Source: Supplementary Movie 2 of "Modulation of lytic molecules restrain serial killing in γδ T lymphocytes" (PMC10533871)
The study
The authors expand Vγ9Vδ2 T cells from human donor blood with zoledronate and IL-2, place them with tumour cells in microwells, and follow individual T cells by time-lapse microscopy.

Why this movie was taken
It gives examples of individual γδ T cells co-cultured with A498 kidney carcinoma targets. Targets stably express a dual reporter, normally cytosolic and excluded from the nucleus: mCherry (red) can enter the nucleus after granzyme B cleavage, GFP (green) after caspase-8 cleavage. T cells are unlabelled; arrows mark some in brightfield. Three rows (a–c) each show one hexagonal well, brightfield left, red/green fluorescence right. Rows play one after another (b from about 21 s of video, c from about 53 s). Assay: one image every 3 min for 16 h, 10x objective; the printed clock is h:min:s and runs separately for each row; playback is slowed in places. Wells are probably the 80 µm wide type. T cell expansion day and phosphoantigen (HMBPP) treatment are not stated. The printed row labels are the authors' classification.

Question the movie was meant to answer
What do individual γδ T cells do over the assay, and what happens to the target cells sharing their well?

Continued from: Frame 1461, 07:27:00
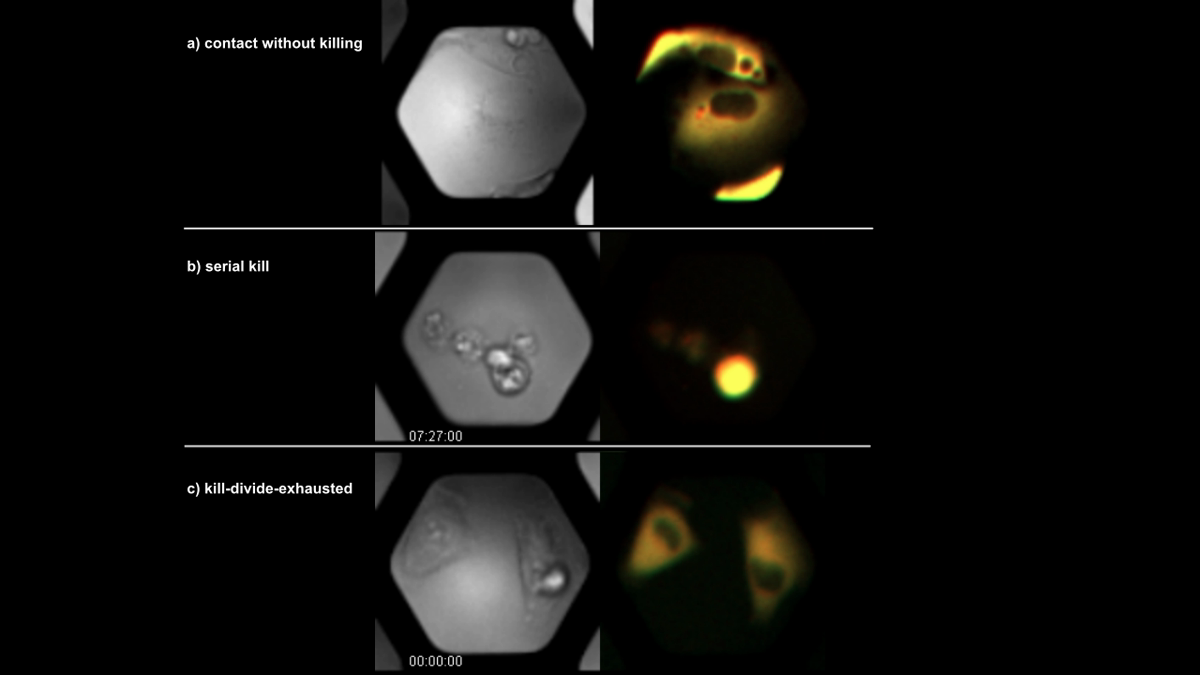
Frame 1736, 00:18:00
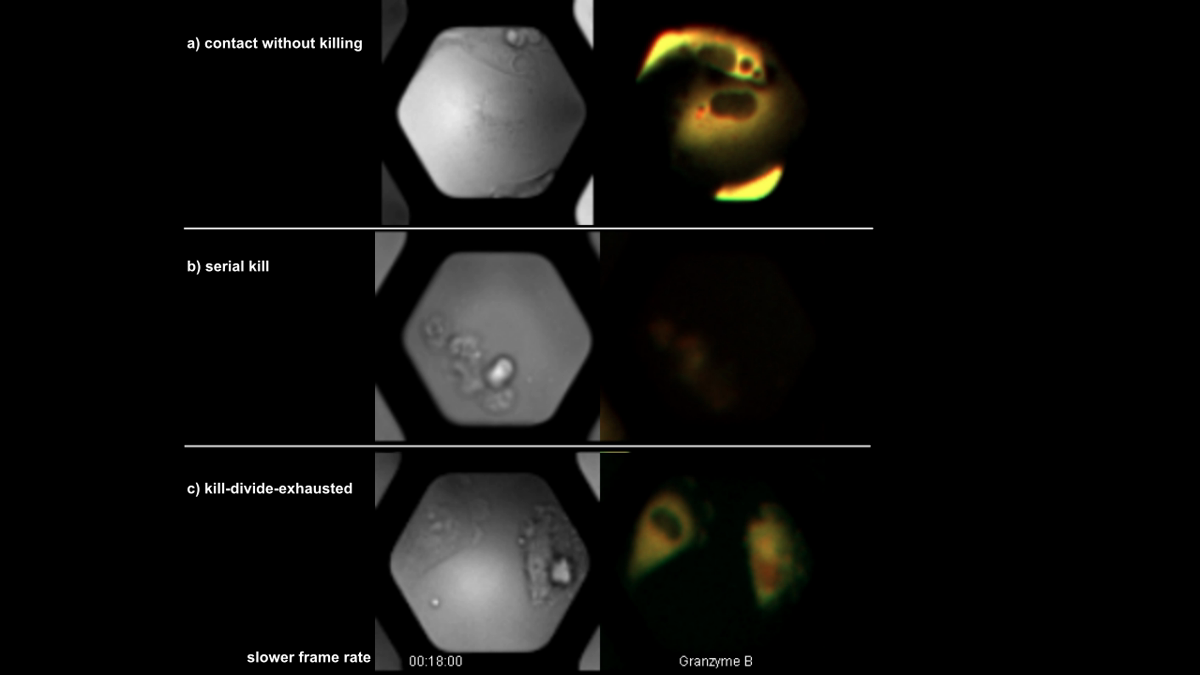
The γδ T cell in well c kills the target it was already touching, and mCherry entry identifies granzyme B more cleanly than in well b. The nucleus is dark at clock start. Between 0:12 and 0:15 its mCherry signal, relative to the cytoplasm, roughly doubles while GFP barely changes, so caspase-8 activity is not evident. At 0:18 blebs stud the target's margin while its body is still elongated and the T cell remains attached. Blebbing within one 3 min frame of the scored hit suggests that granzyme B rapidly engaged caspases and actomyosin contraction; in NK-killed cells, caspase-3 activity follows granzyme B by about 6 min (PMC6092488). Contact began before imaging, so the true delay is unknown. The other target keeps a dark nucleus.

In well b, the last corpse swells into a pale sphere that has lost most reporter by 8:54, leaving mainly weak GFP, and is a ghost by 10:30. This fits secondary necrosis with membrane rupture. The paired refractile body beside the ghosts at 9:27–10:30 is probably the two daughters of the 5:12 division pressed together. No targets remain to test further killing.

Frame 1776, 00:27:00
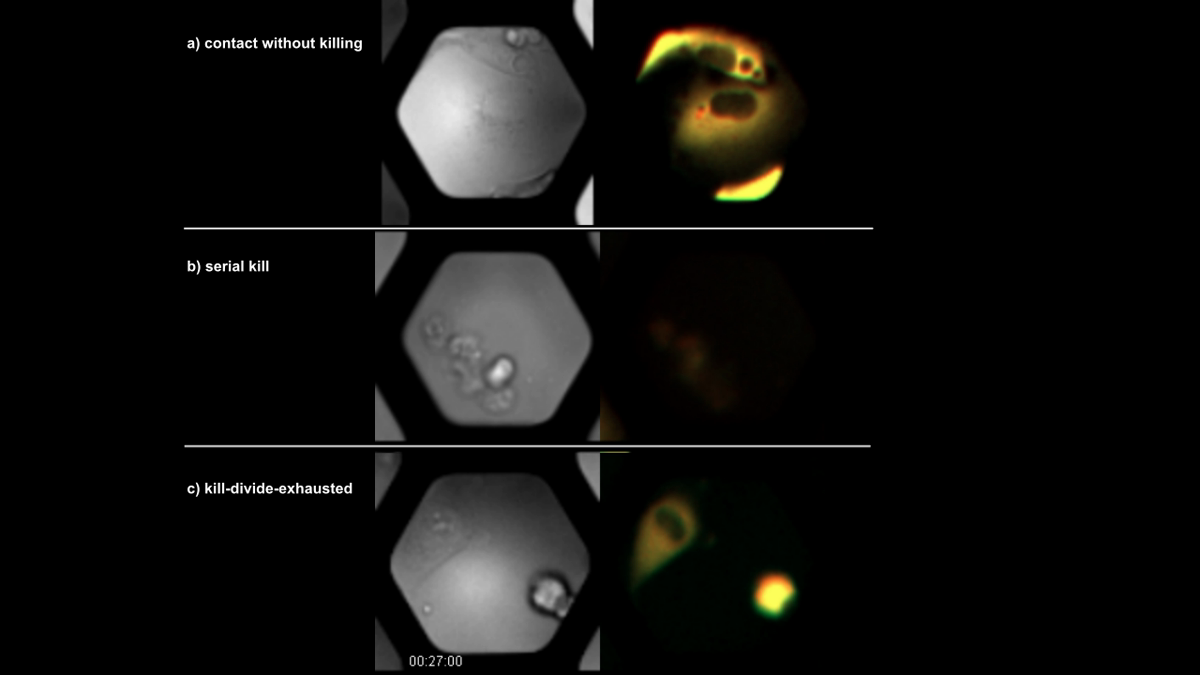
The killed target in well c completes apoptotic collapse. Within 9 min its elongated, blebbing body has detached from most of its footprint and drawn into a compact, refractile ball, about 12 min after nuclear mCherry was distinct. The process is probably the caspase-driven actomyosin contraction and loss of adhesion inferred for well b. Both reporters look much brighter because the same cytoplasm is now packed into a thick sphere, so this does not show further cleavage. The opposed mCherry and GFP rims probably reflect channel offset, and the glare makes caspase-8 unreadable from here. Strong reporter retention means the membrane has not grossly leaked.

The γδ T cell probably remains attached: a small unlabelled body sits between the corpse and the wall, matching a notch in the corpse's fluorescence. It has therefore not visibly moved on to the second target, which stays spread with a dark nucleus, so the lethal hit remains confined to the contacted cell.

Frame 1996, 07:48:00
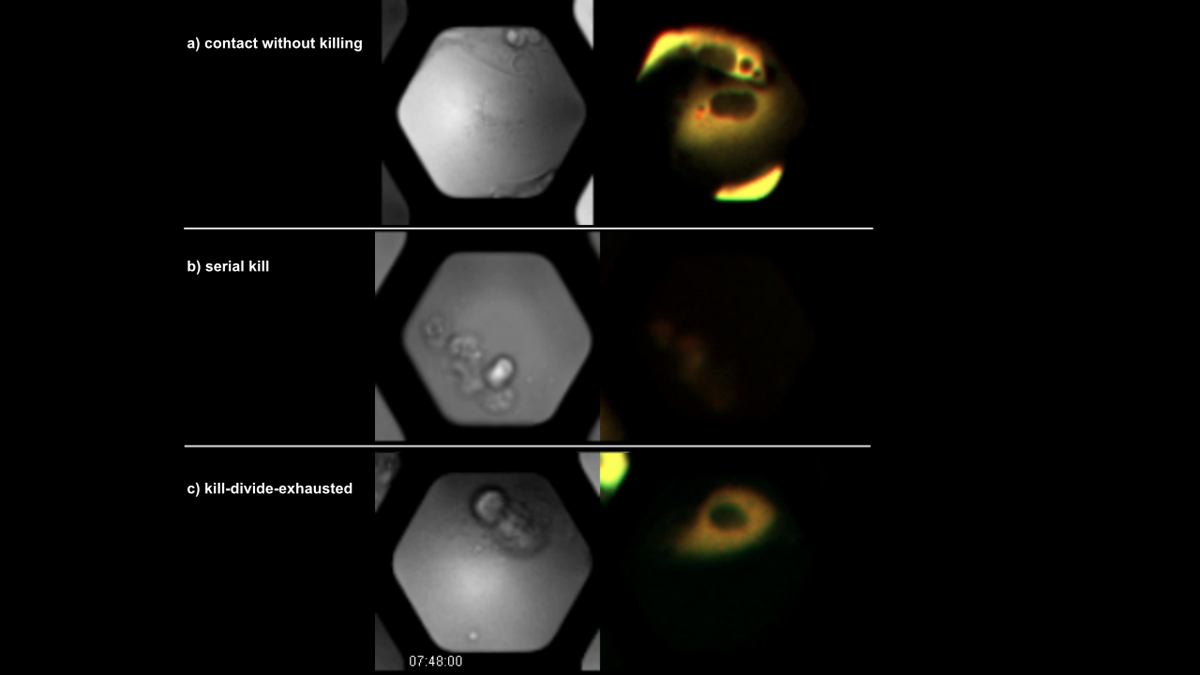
The γδ T cell in well c stays with its first victim for hours, then carries it to the second target without visibly killing that one. It crawls around the corpse without leaving it. The corpse keeps strong reporter to 3:15, dims at 3:33, is a pale, swollen sphere by 3:48 and has nearly faded by 4:21, leaving mainly weak GFP. This is probably secondary necrosis with membrane rupture, about 3–4 h after the granzyme B hit.

The T cell and ghost are together at the wall at 4:36 and at the second target's edge by 4:51–5:09, with the ghost's weak GFP travelling alongside. The T cell therefore appears to tow its victim, as suspected in well b.

The pair overlies or abuts that target through 7:48, yet its nucleus stays dark to both reporters as it migrates and becomes more compact. Nearly three hours of contact therefore separate killing from mere proximity. Cargo depletion is possible, but so is a synapse still oriented toward the corpse, or weak triggering. From 6:45 the T cell is rounded, and at 7:48 it looks larger, perhaps approaching mitosis, but no division is visible.

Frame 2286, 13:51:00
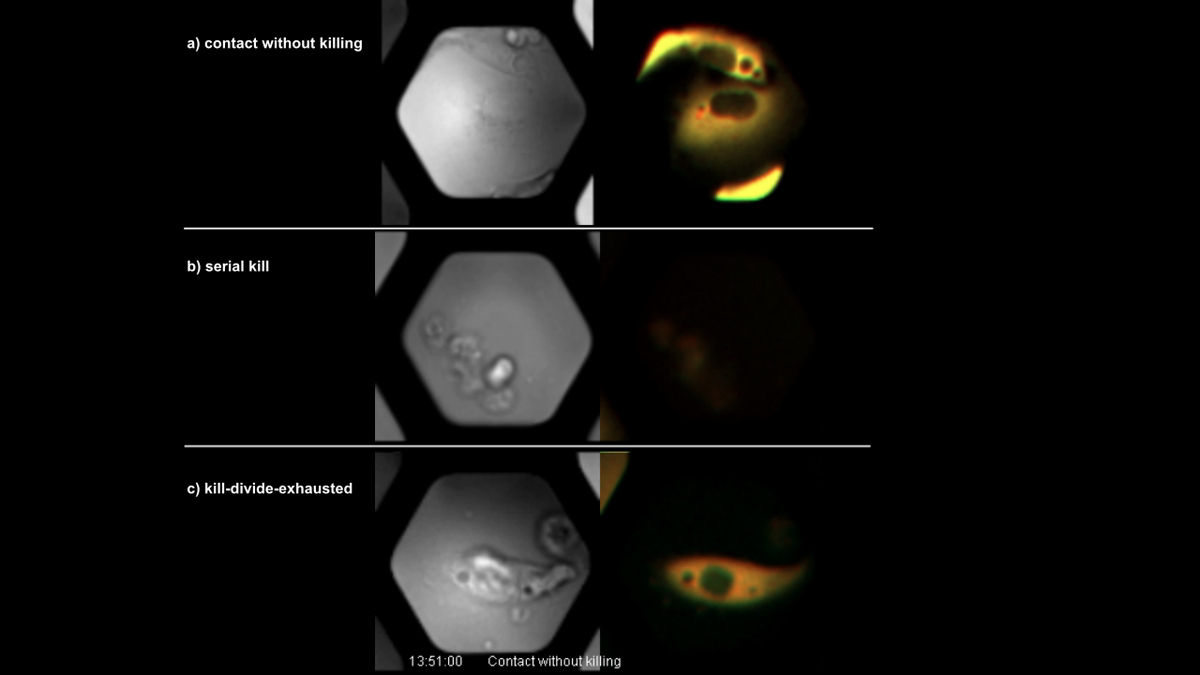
The γδ T cell in well c divides after its single kill, and neither the mother nor its daughters visibly kill the second target. The rounding suspected at 7:48 ended in division: the cell is a single large sphere at 10:21, pinched into two equal daughters at 10:27 and separate by 10:33. By 10:42 they are losing their round shape, and by 12:15 both are drawn-out and pressed on the target, so they have quickly regained polarity and adhesion.

The ghost stays beside the dividing cell as a translucent disc, apparently until about 12:06, and lies clear of the target near the wall with faint residual reporter by 12:48–13:03. At 13:51 two elongated refractile bodies, plausibly the daughters, overlie the target, whose nucleus still excludes mCherry and GFP as it stretches and migrates. About an hour of contact without the corpse has therefore not restored killing, so a synapse held by the corpse is a less likely explanation for this later failure.

Lytic granules may be spent or diluted by division, but weak triggering or a resistant target would look alike. "Exhausted" describes this behaviour, since no exhaustion marker is measured here.

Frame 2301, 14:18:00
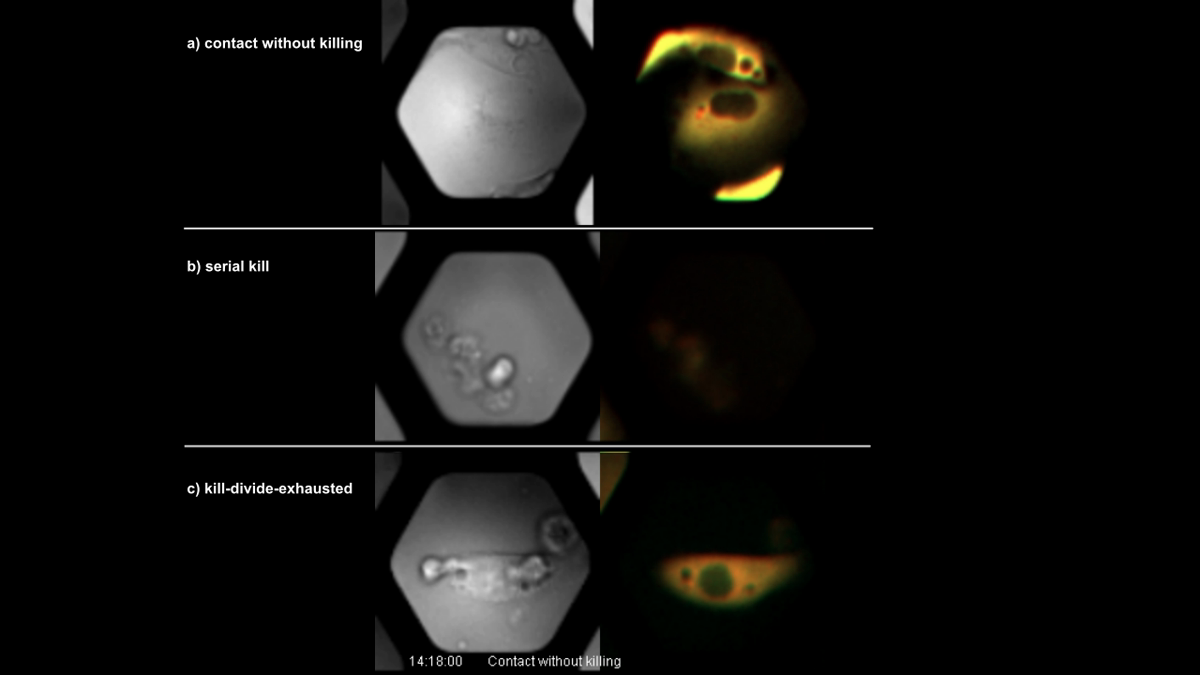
The two γδ daughters in well c keep crawling over the surviving target without visibly killing it. Over 27 min the right-hand one reaches toward the wall with a rounded end by 14:00, draws back onto the target by 14:09, stretches again and then shortens. The left-hand one works outward and by 14:18 is dumbbell-shaped at the target's tip. In other work, strong receptor triggering raises calcium and arrests T cells in a stable synapse, so this restless shape change leans toward weak triggering. It does not exclude spent granules, since I cannot see calcium or lytic cargo.

This stretch of contact alone is more than twice the 12 min from contact to collapse in well b's first kill, yet the target's nucleus still excludes mCherry and GFP. The target remains spread, and its upper edge straightens, probably under actomyosin tension between adhesions, without blebbing or rounding. The ghost stays at the wall, apart from the target.

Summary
Vγ9Vδ2 T cells can kill by delivering granzyme B through perforin or by activating caspase-8 through death receptors; the reporter separates these routes in each target. In well a, motile T cells met targets repeatedly over 16 h, and one divided at about 8:06. No target with a readable nucleus showed cleavage. In well b, one T cell and its progeny apparently killed all four targets in about 4.5 h: the first at 1:06, the second near 1:54, the third near 2:36 and, after a T cell division at about 5:12, the fourth near 5:36. Contact to collapse took about 12 min for the first. Corpses balled up, kept their reporter for about 1–6 h, then faded, probably through secondary necrosis. In well c, mCherry entered the contacted target's nucleus by 0:15, and it had blebbed by 0:18 and collapsed by 0:27. The T cell carried the corpse to the second target by about 5:09 and divided at 10:27, but that target remained spread and uncleaved at 14:18, with probable daughters still crawling over it.

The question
The movie answers this partly. It clearly shows three fates: contact without visible killing (a, to 16:00), serial killing with a division before the last kill (b, 1:06–5:48), and one kill, division, then ineffective contact (c, 0:15–14:18). Granzyme B is clearest in c at 0:15 and in b's first kill, where mCherry entered the nucleus ahead of GFP; glare and thickened cytoplasm make b's second and fourth less certain. The third is scored double positive, both reporters covering its nuclear region, so caspase-8 may have contributed there; I saw no nucleus with GFP alone. The movie does not show why T cells fail, how common each fate is, or whether targets die later. Unlabelled T cells cannot be tracked continuously, and "exhausted" is a behavioural label here.

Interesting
1. T cells stay on corpses, for at least 45 min in b and apparently about 12 h in c, where T cell and ghost travel together to the next target. Incomplete synapse release could slow serial killing. Joint movement is fairly clear in c; whether it costs kills is not. Label T cell membranes and actin, and block LFA-1 after the hit.

2. Division does not predict killing: in b a target dies about 25 min after it, while in c the daughters keep changing shape on a living target for hours. Uneven inheritance of lytic granules, seen in human CD8 T cells (PMC7867409), could explain this, as could weak triggering or target resistance. The contrast is clear but its cause is not. Image calcium, CD107a and granzyme B through division, then add HMBPP or a fresh T cell.

3. In b, the fourth target stayed uncleaved beside corpses through 5:03, although one had already lost its reporter by 3:06. Killing may be tightly confined, with inflammatory leakage delayed. Confinement is fairly sure; leakage is probable. Add a membrane-impermeant DNA dye, measure HMGB1 release, and block caspases or NINJ1.

4. The third kill in b may combine both routes. In NK cells, serial killers use death receptors for the final kill (PMC12064871), but here the fourth is scored granzyme B again. Mixed attack is possible, not shown; nuclear envelope rupture could mimic it. Block FasL and TRAIL, and add a nuclear envelope marker.

